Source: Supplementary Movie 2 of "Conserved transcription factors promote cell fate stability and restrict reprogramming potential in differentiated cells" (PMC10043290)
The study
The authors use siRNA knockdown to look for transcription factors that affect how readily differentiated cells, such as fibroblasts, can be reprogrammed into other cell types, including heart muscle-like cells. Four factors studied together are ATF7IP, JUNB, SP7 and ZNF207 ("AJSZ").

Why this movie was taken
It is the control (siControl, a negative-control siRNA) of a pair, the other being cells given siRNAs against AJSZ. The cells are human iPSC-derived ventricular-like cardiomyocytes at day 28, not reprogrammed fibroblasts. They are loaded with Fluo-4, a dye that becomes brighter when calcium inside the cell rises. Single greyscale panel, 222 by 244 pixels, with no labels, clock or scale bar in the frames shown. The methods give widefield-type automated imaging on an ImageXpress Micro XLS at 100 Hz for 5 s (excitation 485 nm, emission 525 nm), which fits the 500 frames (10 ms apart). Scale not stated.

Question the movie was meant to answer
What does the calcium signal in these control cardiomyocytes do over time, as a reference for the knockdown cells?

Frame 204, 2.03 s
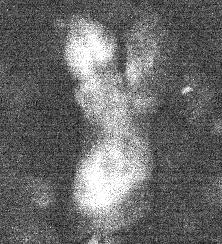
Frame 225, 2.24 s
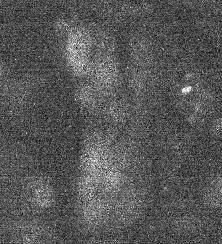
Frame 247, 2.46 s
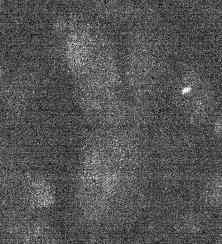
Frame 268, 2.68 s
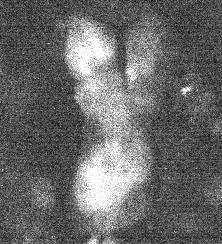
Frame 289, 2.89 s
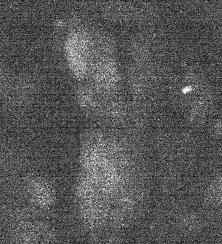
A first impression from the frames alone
The cells that rise earliest also have the briefest transients, and they form one connected strip. Seen: the side cell, the region below it beside the bridge and the near flank of the lower group form a continuous lit strip at peak (1.42, 4.00 s). The side cell and near flank fade first (0.85, 2.13, 3.43 s). The notes report that both join the slow foot before the upstroke and last only about 0.09 s at half height, against up to 0.145 s in the fringe. Inference: early rise and short transient may belong to one cell type or one elongated cell, for example nodal-like or atrial-like cells within a ventricular-like culture, and not to two unrelated quirks. Thinner cytoplasm, less dye or an out-of-focus overlying cell are alternatives.

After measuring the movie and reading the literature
Early-rising heart cells often have shorter calcium pulses
In one beating cluster of lab-grown human heart cells, areas where calcium creeps up before each beat mostly have short calcium pulses, but one equally brief area rises without that creep, the areas are not one unbroken strip, and the main cluster of the companion movie shows the opposite.

What speaks against the finding comes first. The strong form, that the earliest cells are the briefest and form one strip, fails in this movie. Of the four briefest of thirteen regions, three have a rise before the upstroke (a foot) and one, the top of the upper group, has none; it is briefer than the side cell in five or six of seven beats. The strip is broken: a patch between side cell and flank reaches half-rise 15-35 ms after both neighbours in seven of seven beats, and the foot nearly vanishes there. In the companion knockdown movie, the left cluster has a clear foot region that is not brief, and the sign is reversed; only the right group, one of two, agrees. No second siControl cluster exists to test repetition, and no markers, outlines or Hoechst image are in the movie to test identity.

A weaker form holds for this one cluster. Outside clipped pixels, earlier rise goes with shorter duration (rho +0.73) and larger foot with shorter duration (-0.64), also across separate beats, with amplitude controlled and with clipping-tolerant maps. By region the foot-duration correlation is -0.64, and negative in seven of seven beats. The near flank is the briefest (88 ms) and the late fringes the longest (147-154 ms). The lead at 25% of the rise is 5-9 ms, below one frame, though the foot starts 100-150 ms earlier. Regions are hand-placed, several per cell, and perhaps six to eight cells are involved, so chance remains a serious possibility.

Round spots that stay lit late, paired in the side cell and the bridge, look like nuclei, whose Fluo-4 signal is known to lag. Masking such spots lowers the onset correlation to between 0.46 and 0.70, so they contribute but do not explain it. Movement of the side cell is not fully excluded.

What is seen is a co-location of foot and brevity in the side cell and flank. What is untested is cause: subtype, coupling or chance. Separately grown atrial hiPSC cells do have brief transients, but a human sinoatrial cell had a long one, and electrotonic coupling predicts the opposite sign.

The paper plots only pooled durations, beat counts and single traces for this experiment (Supplementary Fig 10); Fig 7 and Supplementary Fig 4 add nothing on it. What is left as new is one local pattern in one cluster, of low interest.

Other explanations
(a) Nodal- or atrial-like subtype in the early cells, about 15%. For: foot and brevity together in side cell and flank; separately grown atrial hiPSC cells have shorter transients than ventricular ones (CaTD50 282 vs 397 ms, PMC7780813). Against: upper top equally brief without foot; Movie 3's leading area not brief; the one human sinoatrial cell in PMC3621208 had a longer transient than rabbit cells. Untested: no markers.
(b) One elongated cell forming the strip, about 5%. For: lit together at peak. Against: late break in 7 of 7 beats, separate round spots. A nucleus or overlying dim cell at the break could rescue it.
(c) Measurement effect as main cause, about 15%. For: cores clip up to about half of pixels, lengthening duration; late fringes lie at cell edges and may be out of focus or shifted; the side cell's right edge moves about 5 px in the edge profile, and its registration failed. Against: survives exclusion of clipped pixels, amplitude control and median maps; upper, bridge and lower groups move at most about 1 px. Movement of the side cell is not fully excluded.
(d) Electrotonic coupling alone, <5%: in rat and pig ventricle early sites have longer action potentials (PMC3792354), the opposite sign; action potential, not calcium.

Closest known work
Nearest, opened: PMC7780813. Same: fast rise and short transient go together in hiPSC cardiomyocytes (atrial vs ventricular). Differs: separate, paced cultures; no foot, no leader within a cluster. Left as new: only the within-cluster co-location of foot and brevity in one cluster, with an exception.
PMC4405540 (opened): nuclear Fluo-4 slower than cytoplasm; explains round spots. Neonatal mouse, paced, confocal.
PMC5644063 (opened): hiPSC pacemaker clusters contain nodal- and atrial-type cells in an organised layout; action potentials of dissociated cells, no onset-duration map.
PMC3621208 (opened): human sinoatrial calcium transient longer than rabbit; against short = nodal.
PMC3792354 (opened): activation time and action potential duration inversely related; opposite sign.
PMC11394733 (opened): review; SAN-like hiPSC cells have short action potentials.
PMC6203247 (opened, keyword search found nothing). PMC5612473, PMC3695077 (listing only): diastolic local calcium release in sinoatrial cells.
Ten title/abstract searches found no paper mapping foot against duration cell by cell; that is weak evidence of absence.

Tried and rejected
Clipping as sole cause (excluded pixels, median maps). Amplitude and dF/F0 as confounds (partial rho 0.72-0.74; duration vs dF/F0 0.09). Shared beat noise (separate beats). Nuclei as sole cause: masks from 12 settings leave rho 0.46-0.68, discs 0.67-0.70; the first mask also took bright cytoplasm, so 0.54 from a check overstated their part. Side-cell registration failed and was replaced by edge profiles. An isolated bright cell gave no beat; its numbers are ignored. Fringe and left-top feet of about zero or below reflect noise near baseline.

